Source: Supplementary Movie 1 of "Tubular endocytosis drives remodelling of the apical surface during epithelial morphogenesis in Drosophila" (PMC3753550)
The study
The authors film living Drosophila embryos during cellularization, the roughly one-hour period in which a syncytium of about 6,000 nuclei is divided into separate epithelial cells. They study the apical plasma membrane and the membrane-trafficking machinery near it.

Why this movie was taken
It is the basic description of the apical surface in embryos with no mutation or treatment described. The embryo expresses GAP43::mCherry, a plasma membrane marker (white). It is imaged live through the coverslip by TIRF microscopy, which lights only a thin layer next to the glass, so the view is face-on to the apical surface and membrane lying deeper appears dark. Single greyscale panel. The printed clock runs from 0.02 to 52.52 min; the frame interval is not stated, and many frames in the file are repeats. Scale bar 5 µm. The movie was identified from its caption, which agrees with the single white channel and scale bar in the frames.

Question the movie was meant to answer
What does the apical plasma membrane look like during cellularization, and does its shape or arrangement change over time?

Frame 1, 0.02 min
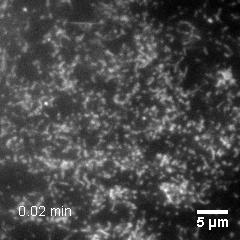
The fly embryo at this stage is one large cell, with about 6,000 nuclei lying beneath a shared plasma membrane. During cellularization that membrane furrows inward between neighbouring nuclei, enclosing each in a tall epithelial cell and expanding the surface enormously. From other work, new membrane comes from internal stores by exocytosis, and the apical surface also holds excess membrane in actin-supported microvilli that can be drawn upon as furrows lengthen. Endocytosis removes apical membrane at the same time. GAP43::mCherry, anchored to the membrane by lipid, reports where that membrane is, and the movie asks whether its apical architecture changes as cells form.

At the start the apical surface is far from a smooth sheet. The membrane is thrown into dense small projections, seen as dots and short, bent threads up to a few micrometres long, some curling into arcs. The dots are probably projections meeting the glass tip-on, and the threads projections or folds lying along it. Dark gaps probably mark membrane held beyond the thin illuminated layer rather than missing membrane. Although the field should span several cell widths, no regular cell outlines are evident, consistent with an early stage, though TIRF would miss deeper furrows. Whether the projections move or turn over cannot be judged yet.

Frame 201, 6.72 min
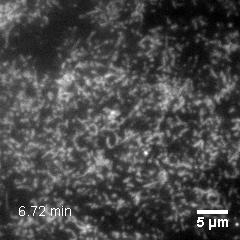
The apical membrane keeps its dense covering of projections but rebuilds their pattern within tens of seconds, so the surface reserve is dynamic rather than a fixed set of folds. Dots, bent threads and small loops are still abundant, yet views 12 s apart share only a small part of their fine pattern and views 30 s apart almost none. The surface as a whole stays in place over these minutes, so sliding does not explain the change. Projections are therefore probably extending, collapsing and bending where they stand as their cores turn over; swaying in and out of the thin illuminated layer could also contribute. The cores are probably actin, but another movie of this study labels growing microtubule ends inside apical protrusions, so microtubules may take part.

Coverage also shifts over larger areas. Several gaps among the central projections fill in, while toward one edge a gap nearly 10 µm across starts to open by about 1.5 min, is clear by about 4 min and persists. That membrane has probably drawn away from the glass; its loss by endocytosis cannot be inferred. Curved threads catch the eye a little more now, but threads are not measurably longer overall. No regular cell outlines have emerged, and nothing yet suggests lasting flattening or depletion of the projections.

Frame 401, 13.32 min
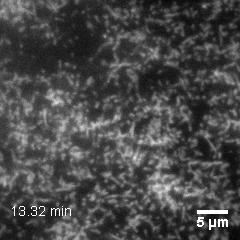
The apical membrane is still remodelling its projections without using up the reserve, and late in this interval more of them appear as long threads. Short dots and rods dominate at about 9-10 min, so the earlier hint of increasingly prominent curved threads was not a steady trend. By 12-13 min, straighter threads a few micrometres long, some joined end to end or crossing, border dark pockets a few micrometres wide. Projections may be lengthening on their actin cores or lying flatter against the glass; chance alignment of neighbours could also mimic long threads.

The large gap persists, but isolated projections, including a small curl at about 10 min, appear within it. This supports membrane being present there but mostly beyond the illuminated layer. Meanwhile the opposite upper region, sparse earlier, gains projections by 13.3 min, so coverage is redistributed rather than clearly lost. The pockets do not form a regular, lasting array, so they cannot be read as cell outlines.

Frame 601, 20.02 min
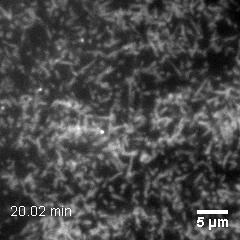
The apical membrane is bringing projections back into the region where it had lain mostly out of reach, so the large gap was reversible. The gap refills unevenly from about 14 min, is fullest near 18.5 min and thins again slightly by 20.0 min, when it is still crossed by many separate threads, several of them 3-5 µm long. This strengthens the view that membrane there had drawn away from the glass rather than been lost. The surface has probably settled back toward the coverslip.

Projections are also lengthening across the whole surface, gradually since about 13 min rather than in a brief burst, and outside the former gap as well as within it. They are probably growing on their cores, although lying flatter against the glass would look similar. Dense clusters form and disperse within about a minute while the surface as a whole stays in place, which indicates continued local turnover. A few compact, very bright spots also appear sporadically; they could be vesicles, tightly curled membrane or material outside the embryo. Flattening and cell outlines are still not apparent.

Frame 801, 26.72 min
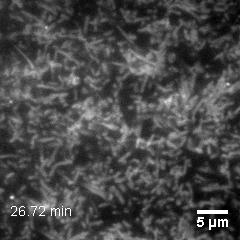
The apical membrane still holds its surface as projections, and these keep lengthening, so that more of them now lie as straight, extended threads. The change is gradual: views at 22-23 min still contain many short rods and dots, but on average threads are longer than at 20 min and become longer still by 26 min. At 25.4-25.6 min a nearly straight strand runs for more than 10 µm, then breaks up within about 12 s. Such a length probably reflects several projections lined up end to end, or a transient fold, rather than one microvillus. By 26.7 min some threads lie side by side in small sheaves, as if neighbouring projections had been laid over together against the glass or overlying envelope; elongation of their cores could look similar.

Below the centre, a gap opens by 22-23 min and is largely refilled by about 25 min, which again fits membrane moving out of and into reach rather than being consumed. Neither net loss of projections nor cell outlines can be made out.

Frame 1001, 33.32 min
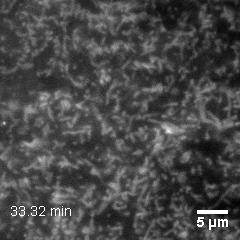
The apical membrane stops lengthening its projections and begins, slowly, to shorten them, while still holding longer threads than at the start. Rods and threads of several micrometres stay common to about 30 min, some gathered in sheaves. By 31-33 min short rods, dots and curls are somewhat more frequent, yet threads several micrometres long are still plain at 33.1 min. Projections are probably starting to shorten on their cores or standing more upright to the glass. The cover also thins by roughly a tenth over this interval; fading of the label could account for part of that.

Central gaps several micrometres wide open by 31-32 min and are largely repopulated by 33.3 min, continuing the reversible exchange with deeper membrane.

From about 30 min a faint, even GAP43 signal grows between projections, clearest toward one side. Smooth membrane may be settling within reach of the illumination there, but out-of-focus light could look the same. Projections still cover most of the surface, and the few larger loops do not form a cell pattern.

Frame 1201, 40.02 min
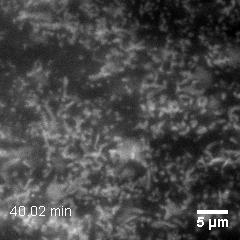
The apical membrane may be starting to give up its dense, thread-like relief: projections go on shortening, as they have since about 30 min, and late in this interval they also become sparser. The shortening is slow and sustained, so it is more than a flicker, but it is not yet shown to be lasting. Rods and threads still cover the surface to 36.7 min, including thin straight strands several micrometres long. From 37.8 min wider gaps separate patches of projections, and by 40.0 min dots, short rods and small rings about 1 µm across prevail in many areas, with some threads remaining. Microvilli may be shortening as their cores disassemble, or standing tip-on; the rings could be tightly curled projections.

Even GAP43 signal now forms hazy patches a few micrometres wide among the projections, and the broad gap toward one side is grey rather than black. This modestly strengthens the idea of smoother membrane between projections, but defocus or uneven illumination could produce it. Membrane released from projections could feed the furrows or be internalized, but neither route is visible here. Cell outlines remain absent.

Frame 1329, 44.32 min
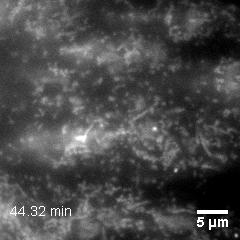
The apical membrane is now losing its projection cover at the fastest rate so far, and the whole surface begins to slide. Short rods and dots still cover most of the surface to about 41.4 min. By 42.8 min broad sparse zones have opened, and by 44.3 min the total length of threads per area is more than a quarter lower than at 40 min, with many zones holding only scattered dots over an even grey GAP43 signal. The threads that remain are not clearly shorter, so projections are being lost or moved out of reach rather than uniformly shortened. Smoother membrane probably takes their place, although retreat from the glass with out-of-focus light remains possible, especially where gaps are black.

From about 40.5 min everything in view drifts the same way, at about 1 µm/min at first and 3-4 µm/min by 43-44 min. All parts of the field move together, so the tissue may be flowing or the whole embryo shifting.

Some patches are now rounded and hazy, about 5-8 µm across. That is close to one cell's width, so they may be individual apices bulging toward the glass, but they form no regular array. One, beside a tight bright cluster, can be followed for about 20 s as it slides. A few threads several micrometres long show that relief persists, and compact bright spots recur; whether these are vesicles, curled membrane or outside material is unresolved.

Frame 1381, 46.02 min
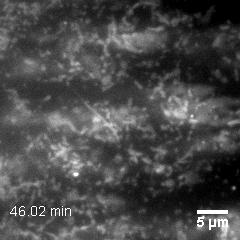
The apical surface is sliding faster, at about 4 µm/min and then 6 µm/min, and divides into broad, elongated zones while its projections keep turning over. The whole field still moves in one direction. Short rods and dots return over parts of the central surface within about half a minute, probably as membrane comes back within reach or projections regrow or tip over, but the overall cover stays about as low as at 44.3 min.

From about 44.9 min a dark band roughly 4-5 µm wide separates two strips of projections and persists to 46.0 min, with only a few dots and threads in it. It runs roughly along the direction of sliding. Probably the surface has buckled away from the glass there; one band does not make a cell boundary. The hazy patches brighten and fade as they slide: one about 5 µm across is followed for about 24 s, so it is more than a flicker, but whether it is a single apex stays open.

By 46.0 min a straight thread of about 7-8 µm crosses a cluster beside the band, and curved strands border dark pockets. Long projections or folds can therefore still form, and lasting flattening is not established.

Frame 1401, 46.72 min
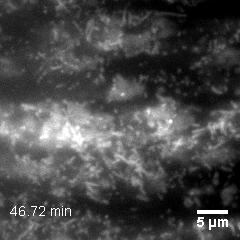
The apical surface is still sliding sideways, now at 5-6 µm/min, while part of it presses closer to the glass. The long straight thread, the dense cluster on the other side of the field and a bright spot beside that cluster all shift the same way by about 3-4 µm in some 40 s. Every part of the field moves in this direction, the slowest at about two thirds of the common rate. The motion therefore belongs to the surface as a whole with some local lag, and tissue flow or movement of the whole embryo could produce it.

The thread stays recognizable until 46.6 min, so an individual projection or fold can last over half a minute, longer than the bulk of the earlier pattern did; it then merges into a brightening patch. There GAP43 intensifies into a broad strip, probably crowded membrane nearer the glass. Below it, crossing threads refill a dark gap.

From 46.6 min a hazy patch of about 5 µm appears in the dark band, consistent with membrane bulging back into reach. It is not evidence for a cell outline.

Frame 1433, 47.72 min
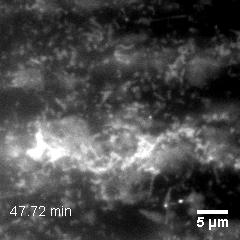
The apical membrane is now sorting into smooth rounded patches framed by crowded membrane, the strongest hint so far of a cellular pattern. Within the broad strip, separate threads and clusters give way by 47.6 min to connected, branching cords of intense GAP43 signal that curve around even grey patches about 3-6 µm across. Larger patches approach one cell's width, which gives some support to the idea that they are bulging apices. Projections and folds may be gathering along their edges as the tops smooth. However, patch sizes are uneven and the borders change within about 10-20 s, so buckling against the overlying envelope could also produce them.

Most of the surface slides together at about 4-5 µm/min. One bright spot beside the cluster moves nearly 3 µm, then almost stalls by 47.4 min while the membrane around it goes on, so it may be only loosely attached; the brightest membrane cluster keeps moving and condenses. Short projections repopulate the dark band. Below the strip, thin straight threads cross a dark gap, possibly membrane stretched as neighbouring surface pulls away.

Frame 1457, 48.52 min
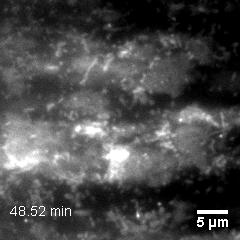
The apical surface is now settling into smooth domes of roughly cell width, with the remaining crowded membrane drawn into the seams between them. One even GAP43 patch about 6-7 µm across stays beside the brightest cluster near the centre throughout these 48 s as both slide about 4-5 µm. This weakens my objection that the patches are too short-lived to be cells. By 48.3 min a similar dome adjoins it, with a branched cord between them, and others spread through the upper strip, where many short projections give way to even signal. These are probably individual apices bulging toward the glass as their microvilli shorten.

The connected cords break up, and the central cluster condenses into a compact mass, probably projections or folds gathered where apices meet. Below it, a bent thread persists to about 48.0 min, then vanishes as the dark gap widens. Scattered rods and a 4 µm thread survive, so flattening is uneven, and buckling against the envelope remains possible.

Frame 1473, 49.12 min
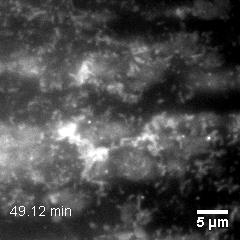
The apical membrane keeps its roughly cell-wide dome while tightening the seams around it, but projections return over neighbouring domes, so smoothing is still reversible. The dome beside the central membrane mass persists, about 5-6 µm across, as both slide roughly 3 µm in 36 s. The two brightest clusters, separate at first, become joined by a cord by 49.1 min. A second, branching cord reaches from the central mass along the dome's far edge, giving a three-way junction like those where three cells meet. This modestly strengthens the reading of domes as individual apices, though folds between buckled patches could branch likewise.

The other large smooth patch in this strip is covered by short, tangled projections from about 48.9 min, and the upper strip's dome gives way to rods and a dark gap. Microvilli are probably regrowing or tipping into reach there. A compact spot beside one cluster travels with the surface for half a minute, favouring attachment to membrane over loose debris.

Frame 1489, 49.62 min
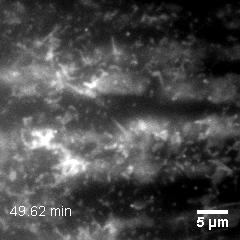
The apical membrane is still alternating between smooth domes and crowded projections, and the pattern around the central dome does not last. The dome is overrun by short projections by about 49.3-49.4 min. The cord joining the two brightest clusters fades by 49.3 min and re-forms by 49.6 min, while the branch along the dome's far edge becomes a scatter of rods. This weakens my reading of a three-way cell junction; transient folds between buckled patches now fit at least as well.

In the upper strip, smooth membrane returns as an elongated dome 8-9 µm wide, and threads converge at its edge. One curved thread of about 4-5 µm stands out at 49.5 min, then blends into a thicker cord, probably projections bundling or a fold tightening.

The clusters slide about 4 µm together in 30 s. A loop beside one persists for roughly 24 s and travels with it, so some projections keep their shape while others change around them.

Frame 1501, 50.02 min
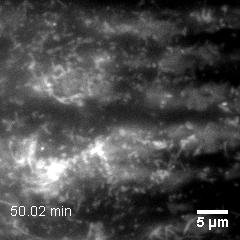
The apical membrane is redistributing its crowded folds: one cluster loosens while another condenses, and smooth patches regain partial rims. As the two bright clusters slide about 3 µm in 24 s, the outer one opens into separate curved strands. The central one stays dense and fans out into fine, near-parallel threads by 49.9 min, suggesting it is a bundle of projections or pleats. A third node brightens beside a smooth patch and joins the central mass by a cord.

That cord now borders membrane that has darkened since 49.6 min, probably by retreating from the glass. This favours some cords being edges of buckled surface rather than cell junctions.

In the upper strip, projections first cover the smooth membrane, then by 50.0 min partly frame an even patch of about 5-6 µm. A bent cord along its lower edge moves with the surface throughout, so some folds outlast the turnover around them. Cell-sized apices remain possible, but no regular array has formed.

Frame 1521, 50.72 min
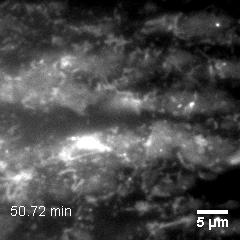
The apical membrane is pressing a new area against the glass while the older crowded sites disperse. The third node and its cord to the central mass break into short rods by about 50.2 min. The mass itself shrinks and dims as it slides some 5-6 µm.

A different site beyond the node starts as a blurred GAP43 glow at about 50.1 min and drifts with the surface. Between 50.4 and 50.6 min it becomes an intense, sharp-edged patch about 8 µm long, with a thin thread along one edge. Blur turning to sharp brightness within about 12 s suggests deeper membrane bulging into reach rather than new membrane delivery, though folds may also crowd there. Some clusters I read as gathered folds may therefore partly reflect closeness to the glass.

In the upper strip, rods briefly cover the patch at 50.2 min and its rim cord disappears; even signal then spreads over 10 µm or more. That exceeds one cell's width and shows no internal borders, which favours broad buckling over single domed apices.

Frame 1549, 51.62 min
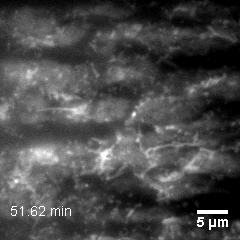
The apical membrane is drawing its projections into long cords and star-shaped nodes around smooth patches, while the area that pressed against the glass at 50.7 min pulls back. That patch stays intense until about 51.1 min, then fades to a blurred glow as it slides some 7 µm. Sharp brightness returning to blur fits a temporary bulge, not lasting membrane delivery.

Beside it, a compact node opens into separate rods by 51.3 min, which tangle into loops and then converge with radiating threads at one edge of an even patch about 5 µm wide. Farther along, a curved cord of about 8-10 µm appears by 51.3 min and persists as it slides, framing an elongated area with other folds. Projections are probably joining end to end, or the surface is creasing.

The broad smooth area in the upper strip resolves into rounded patches by about 51.1 min, so its lack of internal borders was temporary and individual apices remain possible. The enclosed areas are still uneven, so these are not established cell outlines.

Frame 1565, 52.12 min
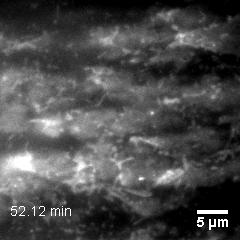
The apical membrane is pressing against the glass at two neighbouring sites, each on its own schedule, while its longest cord comes apart. In one strip, the patch carrying a straight edge thread brightens until about 51.9 min, then dims. Across the dark band, another patch shrinks to a small blur by 51.8 min, then becomes intense and sharp-edged and keeps growing to 52.1 min. Opposite changes only several micrometres apart argue against a uniform focus shift and favour local bulging, although gathering folds could add to the signal.

The curved cord still arches between its nodes at 51.9 min, then breaks, leaving a small branched remnant and a thick bundle about 5 µm long. Projections there are probably separating or regrouping. The star-shaped node loosens into curls, yet the even patch beside it, about 4-5 µm wide, slides roughly 3 µm and remains recognizable. This patch could be an apex, but its changing rim is not an established cell outline.

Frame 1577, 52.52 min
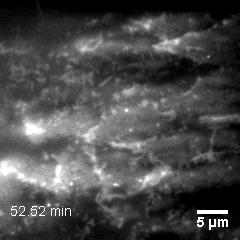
The apical membrane is knitting its projections back into cords around smoother areas, so the break-up at 52.12 min was brief. By 52.52 min a beaded, kinked cord links separate curls and rods beside the central patch. With a curved strand and the persistent thick bundle, it partly frames two adjoining even areas, each roughly 9-12 µm long and 5-6 µm wide. These exceed one cell in length and remain open in places, favouring creased surface over cell outlines, although several apices could lie within each.

The star-shaped node draws into a rod a few micrometres long that holds for about 12 s, perhaps bundled projections. Beside the dark band, one bright patch dims by 52.3 min and recovers within 6 s, again fitting membrane bobbing in and out of reach. Two bright spots slide about 4 µm but the bundle only 2-3 µm, so movement within the common slide stays uneven.

The record ends with the cover of threads and dots down to roughly 60% of its starting density, and much of what is left gathered into cords rather than scattered; neither complete flattening nor a regular cell array is shown.

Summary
During cellularization, the embryo's shared plasma membrane furrows between nuclei to form epithelial cells. Other work names exocytosis, recycling and the flattening of apical microvilli as membrane sources for furrows [PMC10445802]. GAP43 shows the apical part of this system but not the furrows or vesicle traffic.

To about 40 min the surface stays in place while its dense dots, rods and bent threads rearrange within tens of seconds. Threads lengthen gradually from about 13 to 28 min, then shorten to about 39 min. Some gaps refill, so membrane there had probably moved beyond the illuminated layer. From 40 to 44 min the cover falls by more than a quarter, even GAP43 signal spreads, and the surface begins to slide, reaching about 8 µm/min by 50-51 min. By 45 min dark bands separate strips. From 47.6 min, smooth areas repeatedly appear, framed by cords and clusters, though projections sometimes cover them again. At 52.52 min, broad even areas lie between cords. The net course is probably incomplete smoothing, with remaining relief gathered into fewer, coarser structures.

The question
The movie answers partly. Early apical membrane is clearly crowded with small, mobile projections (0.02 min); these are longest near 28 min and still dense at 33.32 min. The arrangement clearly changes late: fewer projections from 42 min, strips and dark bands at 46.72 min, partly rimmed smooth patches at 50.02 min, and larger even areas at 52.52 min, when thread density is roughly 60% of the start. This supports a net shift toward smoother membrane, not established as complete or irreversible.

A comparison movie urges care. A shibire (dynamin) mutant embryo, captioned as blocked in flattening, also shows falling thread contrast and hazy patches over 29 min. Haze and lower contrast alone therefore do not prove flattening. What differs is that its long separate threads still cover most of the surface at the end, and it does not slide. Its caption points to a need for dynamin, but this temperature disrupts cellularization as a whole in such mutants [PMC4359736]. The cause of smoothing is not shown here.

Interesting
1. The whole field slides one way from about 40.5 min, speeding up from 1 to about 8 µm/min, and the dark bands run roughly along that motion. Onset coincides with the steepest loss of projections. Early gastrulation may be pulling and buckling the tissue; in other embryos the invaginating endoderm stretches its neighbours along the body axis [PMC4636290]. The motion is clear; this cause is a guess, and whole-embryo movement is possible. Wider-field imaging with nuclear tracking, or mutants blocking gastrulation movements, would test it.

2. Projections gather into cords and nodes as smooth areas appear (47.6-52.52 min). Cell tops may clear first, leaving relief near junctions. I am moderately sure of the gathering but unsure about junctions. Co-imaging E-cadherin and an F-actin marker would tell junctions from creases.

3. Neighbouring patches brighten and dim independently, within 6-12 s at times (50.4-52.3 min). Local bulging probably moves membrane into reach, perhaps through cortical contraction; folding or membrane delivery could contribute. I am fairly confident of the independent changes, less so of the cause. Simultaneous TIRF and confocal depth imaging with labelled myosin would test it.

